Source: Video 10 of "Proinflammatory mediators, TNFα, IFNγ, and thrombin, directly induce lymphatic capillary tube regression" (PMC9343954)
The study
The authors culture human dermal lymphatic endothelial cells (LECs) in serum-free 3D collagen or fibrin gels, where they assemble into networks of tubes with lumens, and test how inflammatory mediators and drug combinations affect these networks.

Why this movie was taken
By its file number and supplementary legend it is the control for the fibrin series: no inflammatory mediators added. The text numbers some control and treated movies differently, and no label is visible in the frames supplied, so the condition is not fully certain. The medium contains five factors (IL-3, SCF, SDF-1α, FGF-2, insulin) plus FIST, a mix of forskolin and IBMX (raise cyclic AMP), SB239063 (p38 inhibitor) and tubacin (HDAC6 inhibitor). Single panel, greyscale transmitted light, no fluorescent marker, 10x objective. One image every 10 min from 48 to 72 h of culture, played at 12 frames/s. No scale bar is visible.

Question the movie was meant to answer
What happens to the LEC network, its tubes and lumens in fibrin over this day of culture?

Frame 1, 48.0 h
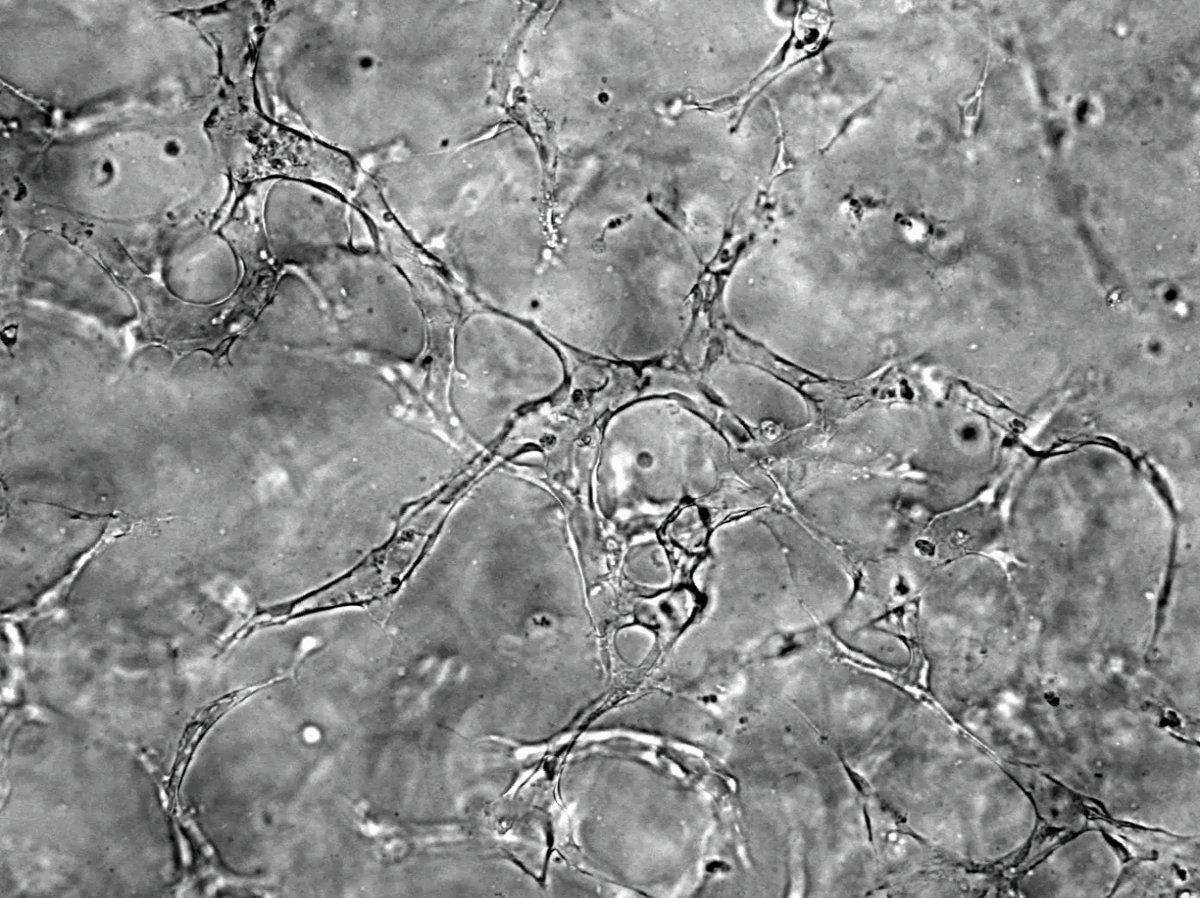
Lymphatic endothelial cells, the cells that line lymphatic vessels, have assembled within the fibrin into a branched, multicellular network. In other endothelial 3D cultures, cells extend through the matrix, join through cadherin junctions, and open lumens by fusing vacuoles or separating their apposed surfaces; in fibrin, plasmin and membrane metalloproteinases help clear the space. With no serum, the five factors here support survival and morphogenesis. In FIST, raised cyclic AMP probably tightens junctions and lowers contractility, tubacin preserves acetylated microtubules, and SB239063 restrains p38 stress signalling. If this is the control, the movie tests whether the network can maintain and enlarge its tubes without inflammatory mediators.

At 48 h the network is established but immature and uneven. Several branches meet at a central hub, and the one running down and left from it has paired edges around a paler interior, suggesting a lumen. Other branches are thin cords, and tapered free ends look like sprouts or exploring cells. The smooth, rounded spaces in and below the hub could be lumens, cavities in digested fibrin, or gel enclosed by a loop of cells; a single focal plane cannot separate these. Scattered dark, granular bodies are probably dead cells that failed to join the network.

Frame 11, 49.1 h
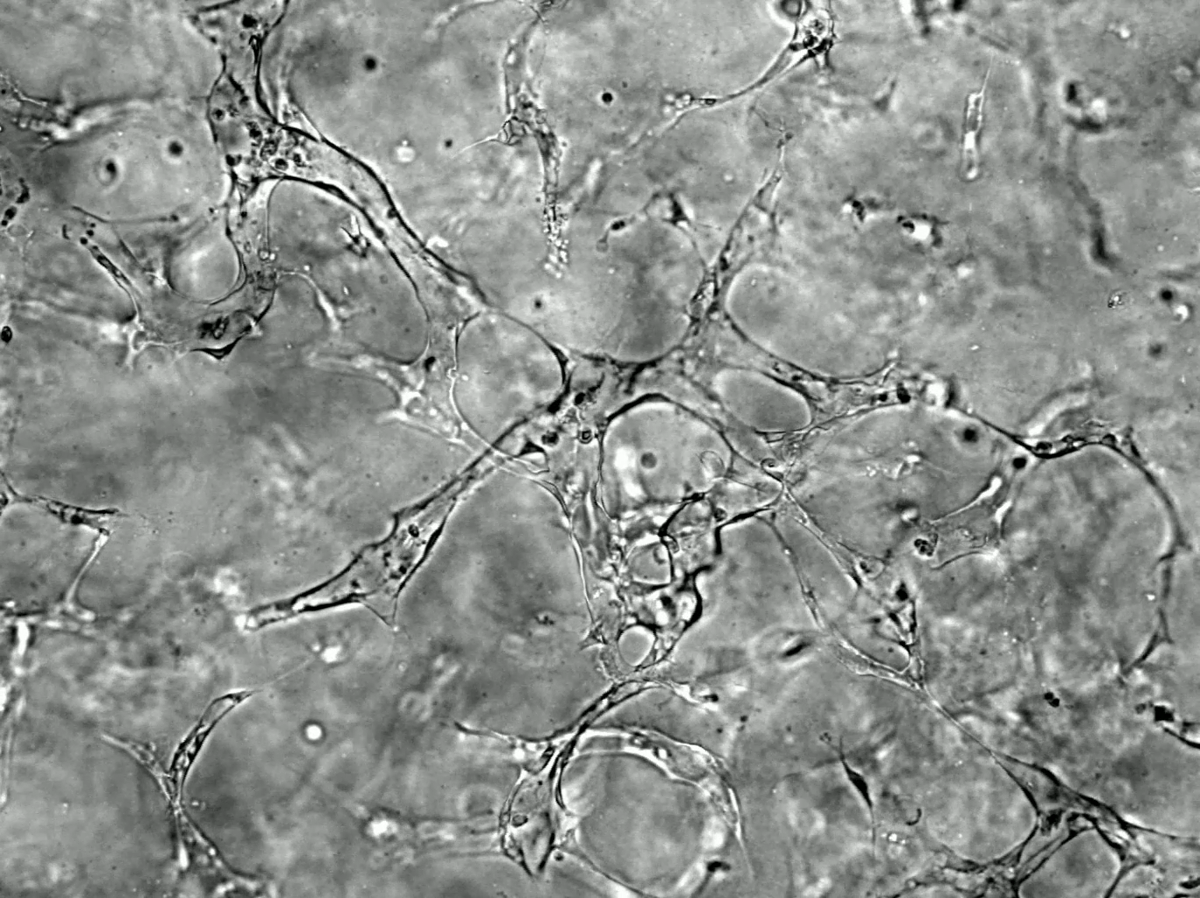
The network is remodelling rather than simply growing: its lymphatic endothelial cells strengthen some routes and withdraw from others while the main layout holds. The trunk from the upper-left node to the hub now shows smoother, more widely separated edges, and the small loop beside it is no longer distinct. This suggests that cells are merging into a broader tube, though a small focus shift could exaggerate it.

Below and right of the hub, a hair-thin strand thickens over the hour as the neighbouring curved link to the same triangular junction fades, so cells have probably moved onto the new route. At lower left, a slender cell process shortens, leaving a fine thread like a retraction fibre, while the branch above it blunts at its tip and puts out a short side spike. Such exchange fits actin-driven protrusion and local actomyosin retraction, which FIST evidently does not abolish. The rounded hub spaces barely change, so their identity stays open.

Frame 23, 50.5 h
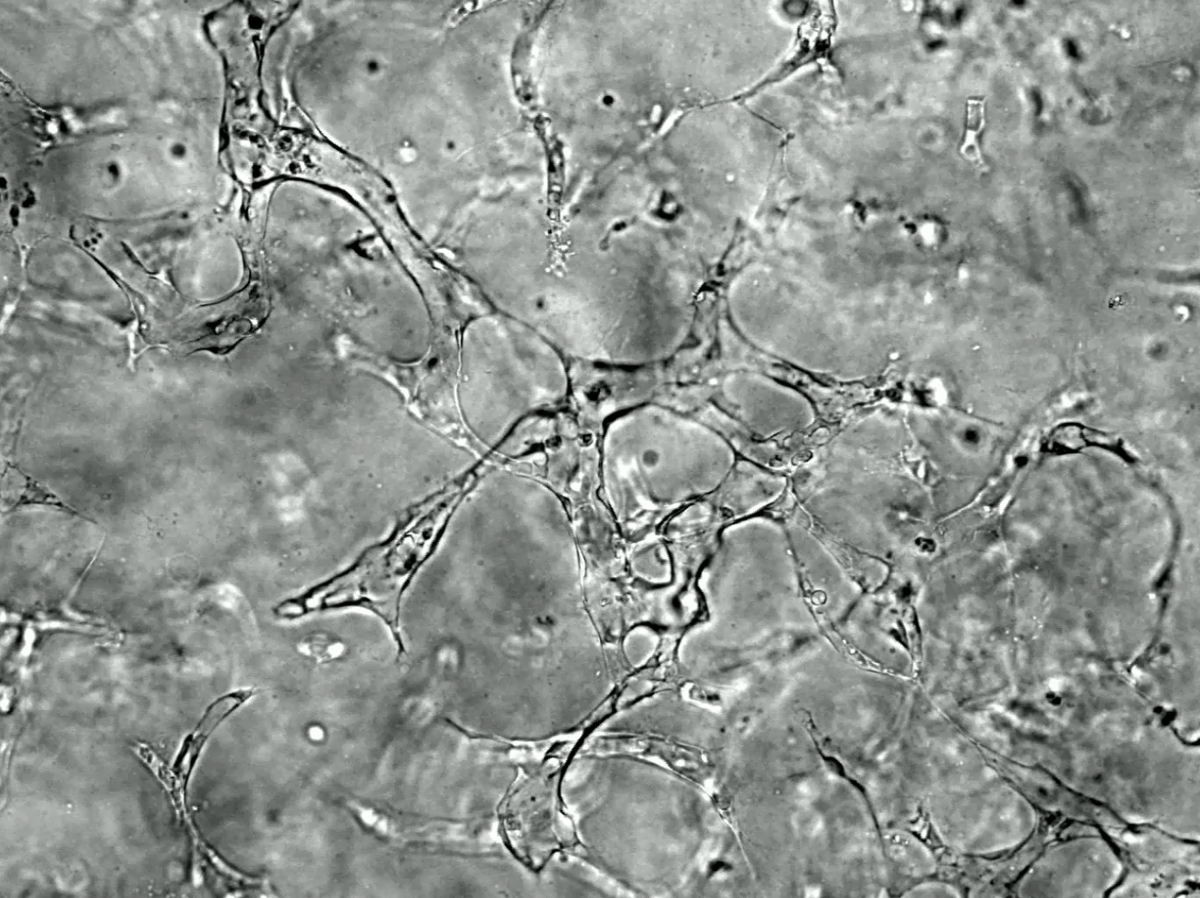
The network keeps its main trunk while its peripheral cells exchange protrusions, withdrawing from some routes and probing others. The sprout up and right of the hub loses its outer length, leaving a hair-thin thread toward the neighbouring cell, and a process at the left edge also thins to a filament. Such threads fit retraction fibres, still anchored to fibrin after actomyosin pulls the cell back. The lower-left branch draws in its tip as its side spike lengthens, so it now forks, redistributing material rather than simply collapsing.

To the right, the broad sheet below the curved branch narrows and the bridge to the hub thins. Between them, a small stellate cell turns upward late in the interval, apparently touching the branch above. Below, an isolated spindle cell lengthens gradually at both ends, probably seeking contacts. The upper-left trunk stays double-edged, supporting a durable tube there, though a patent lumen remains unproven.

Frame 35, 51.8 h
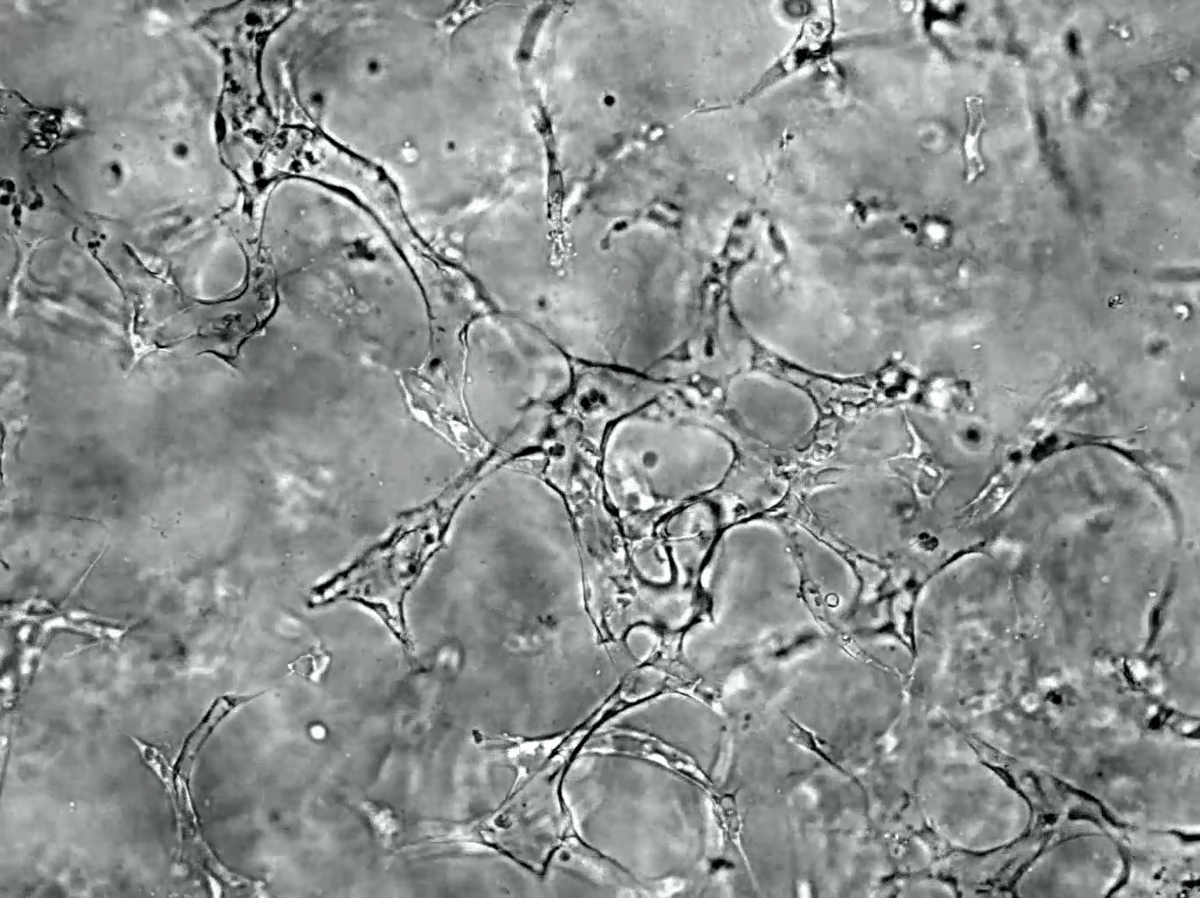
The network is rerouting connections at its right side: the triangular junction below and right of the hub loses its thread to the lower-right trunk, whose tapered tip withdraws. Around 51.1 h the junction sends a curved process toward the right-hand branch, and it persists without clearly bridging the gap. Its appearance within one or two frames fits rapid actin-driven protrusion, though part may have swung into focus. Fine streaks appear between this junction and the stellate cell, perhaps fibrin pulled taut by cell traction.

Lumen-like spaces fare differently. A pale swelling in the right-hand branch flattens to a thin cord by about 51.1 h, whereas the oval space right of the hub becomes rounder, as surrounding cells rearrange or fluid pressure rises; its identity remains uncertain. The upper hub sprout broadens behind its lost thread, while the lower-left branch keeps drawing in its longer arm. The spindle cell now shortens, so its earlier lengthening was temporary.

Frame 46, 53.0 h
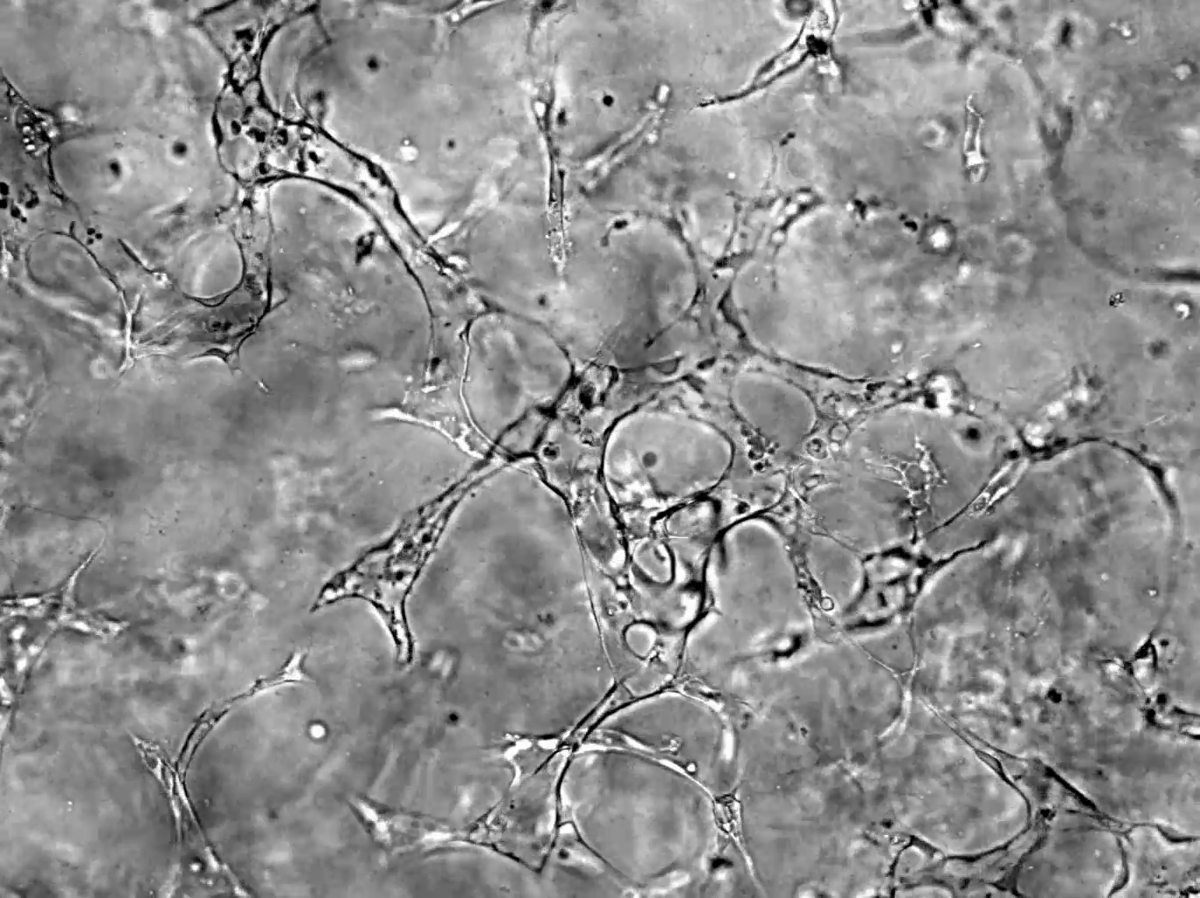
The network is now making connections as well as withdrawing them, closing the gap on its right side. The right-hand branch extends a tapering process that reaches the triangular junction by about 52.8–53.0 h. The junction's body shifts up toward it, probably under traction, while its lower apex is left as a thin strand and its upper link to the hub fades. The stellate cell also sends a process down to the junction, but its body turns lacy, which could mean intense branching or early degeneration.

The lower-right trunk re-extends its tip toward the strand below the junction, so the disconnection I noted was temporary. At lower left, a sprout reaches the small isolated cell by about 52.0–52.3 h and keeps a flared end there, apparently incorporating it. The upper hub sprout first lengthens, then spreads into diverging arms. The main trunk and hub spaces persist, though granular material gathers at the oval space's lower edge, possibly from a dying cell.

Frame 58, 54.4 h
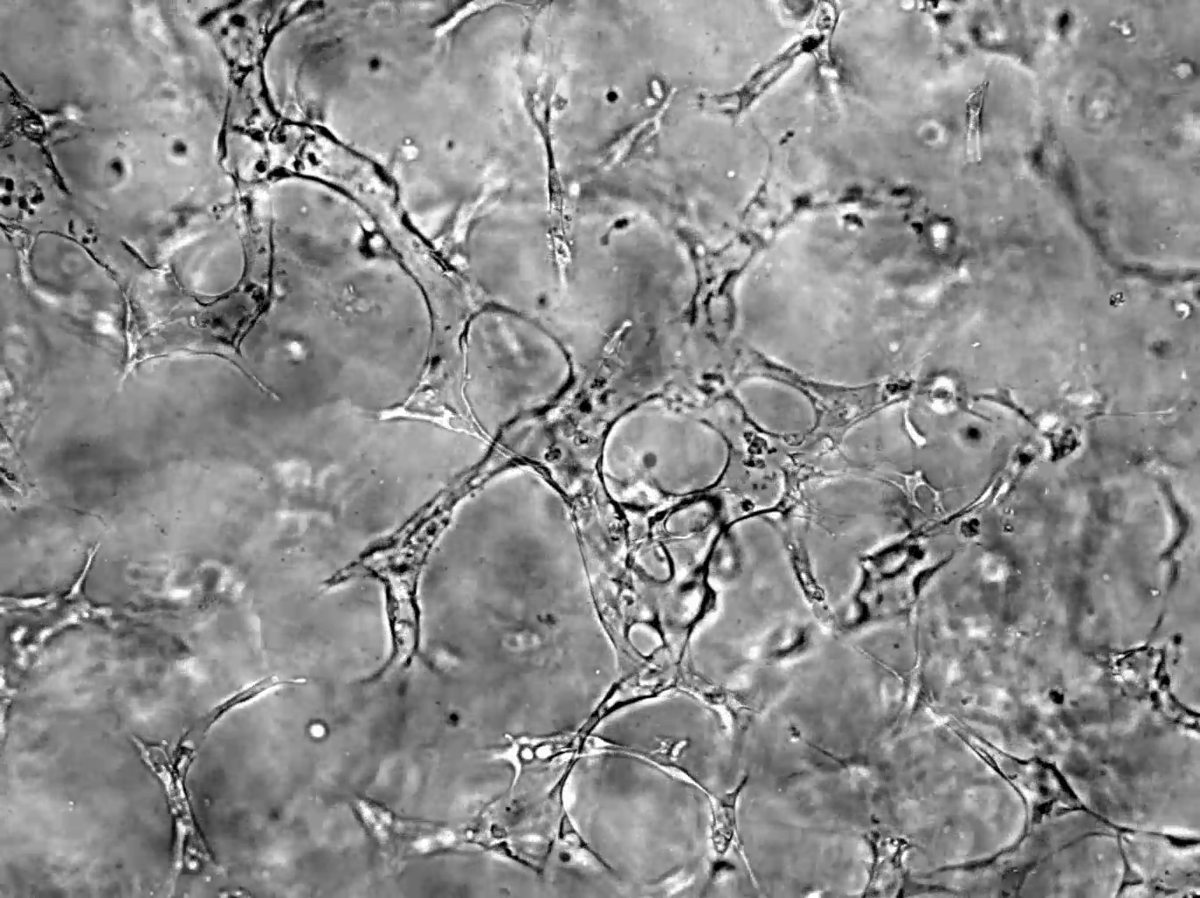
The network trades one long route for tighter local loops on its right side. The right-hand branch holds its arch until about 53.5 h, then pulls free within a frame or so: its near end balls up, a fine thread trails outward, and the far segment is left behind. So abrupt a break suggests that contractile tension exceeded the adhesion at a cell-cell contact. The branch keeps its link to the triangular junction and, from about 53.7 h, has a thin arch toward the upper hub branch. The lower-right trunk's tip now appears to meet the strand below the junction.

The stellate cell draws in its lacy arms and forms a process toward the hub, which weakens my suggestion of degeneration. At lower left, the cell I thought incorporated separates around 53.9–54.2 h and then rejoins, so that contact is still weak. The upper hub sprout's base fades while the hub extends a new spike. The double-edged trunk and the hub spaces persist, so turnover is concentrated in thin links.

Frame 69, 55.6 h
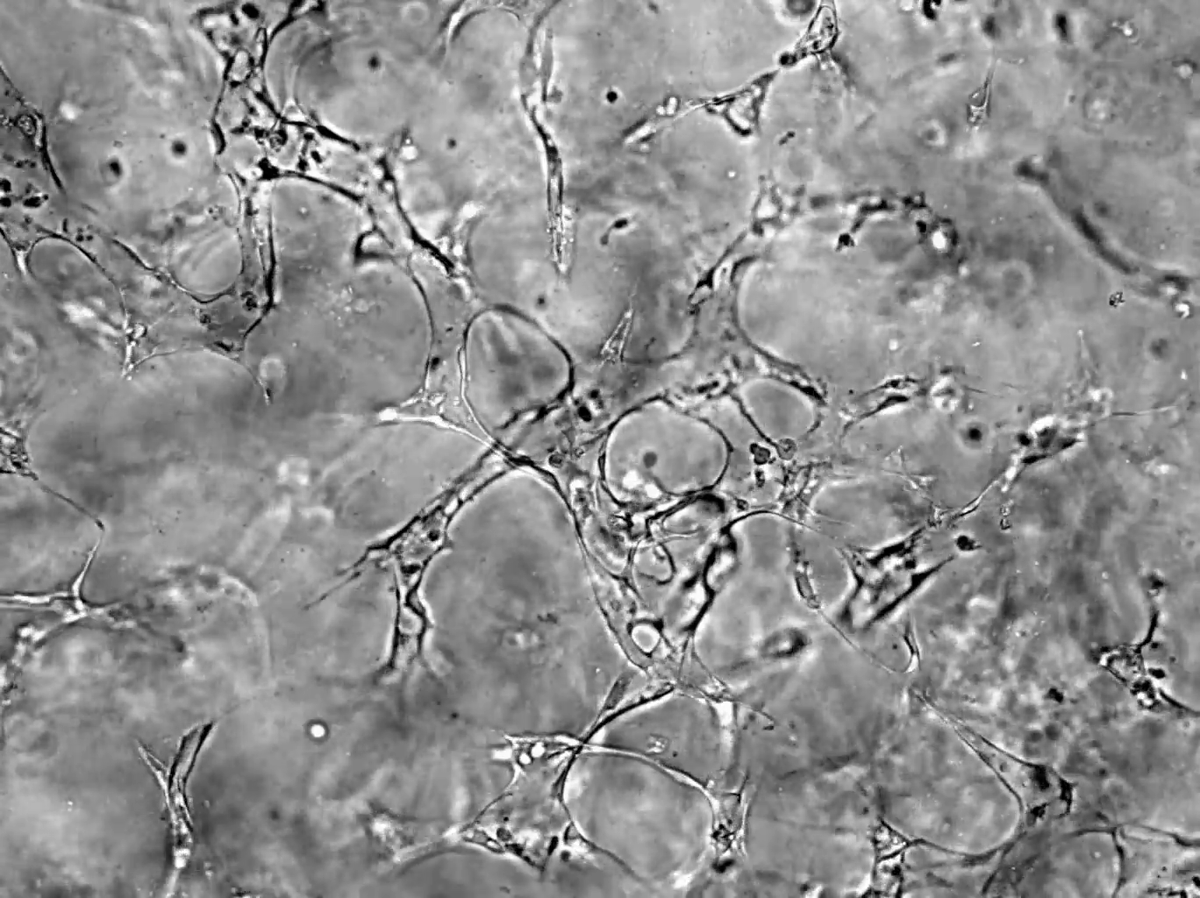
The network consolidates connections in some places while opening others. On the right, the local loops I described are undone: the thin arch between the upper hub branch and the right-hand branch disappears around 55.0–55.2 h, and the cell at its base narrows away from the oval space. Yet the branch above that space broadens at its base and gains a smooth edge continuous with the loop, so cells probably spread along it and strengthen that route.

At the top, a free spindle cell joins its neighbour by about 54.8–55.0 h, probably by adhesion between their processes. A thread also links the left-edge cell to the sprout below it. At lower left, the forked cell, rooted in the cells at the bottom edge, draws in its long arm between about 54.8 and 55.5 h, consistent with actomyosin retraction. The small cell it had rejoined is pulled in with the arm and can no longer be told apart, so that contact held after all.

The upper-left trunk becomes kinked and angular near its granular node after about 55.2 h, so my "durable tube" is less uniform than I implied. The large hub spaces remain open.

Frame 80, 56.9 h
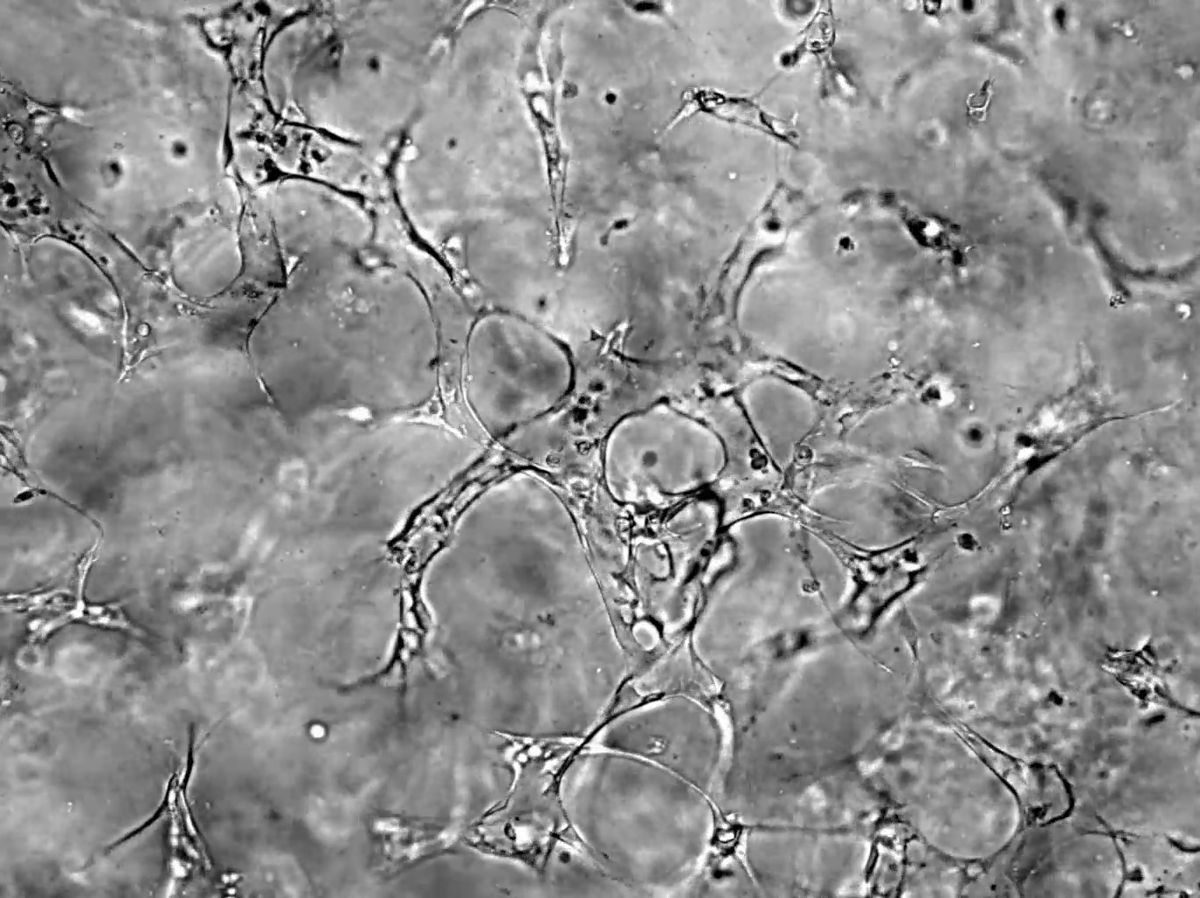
The network keeps its hub while its cells re-tension and swap links around it. On the right, the triangular junction gains straight, taut strands toward the hub from about 56.3 h, and fine streaks gather above them; contractile cells are probably pulling on each other and on the fibrin. Beside it, the hanging process fills out until about 56.1 h, then thins to a beaded thread, consistent with its cytoplasm draining back during retraction.

At the bottom, the central loop sends a straight strand to the lower-right cells by about 56.3 h, and it persists. The lower-left branch withdraws its long arm while its other end spreads a foot. The forked cell folds in its remaining short arm and from about 56.1 h sends a new one down and to the left, away from its old target, so it has turned to probe elsewhere.

The top spindle cell detaches around 56.3–56.6 h, so that junction never matured. At the upper-left node, one trunk edge breaks and the descending limb thins, further weakening my reading of a durable tube there. The rounded hub spaces persist.

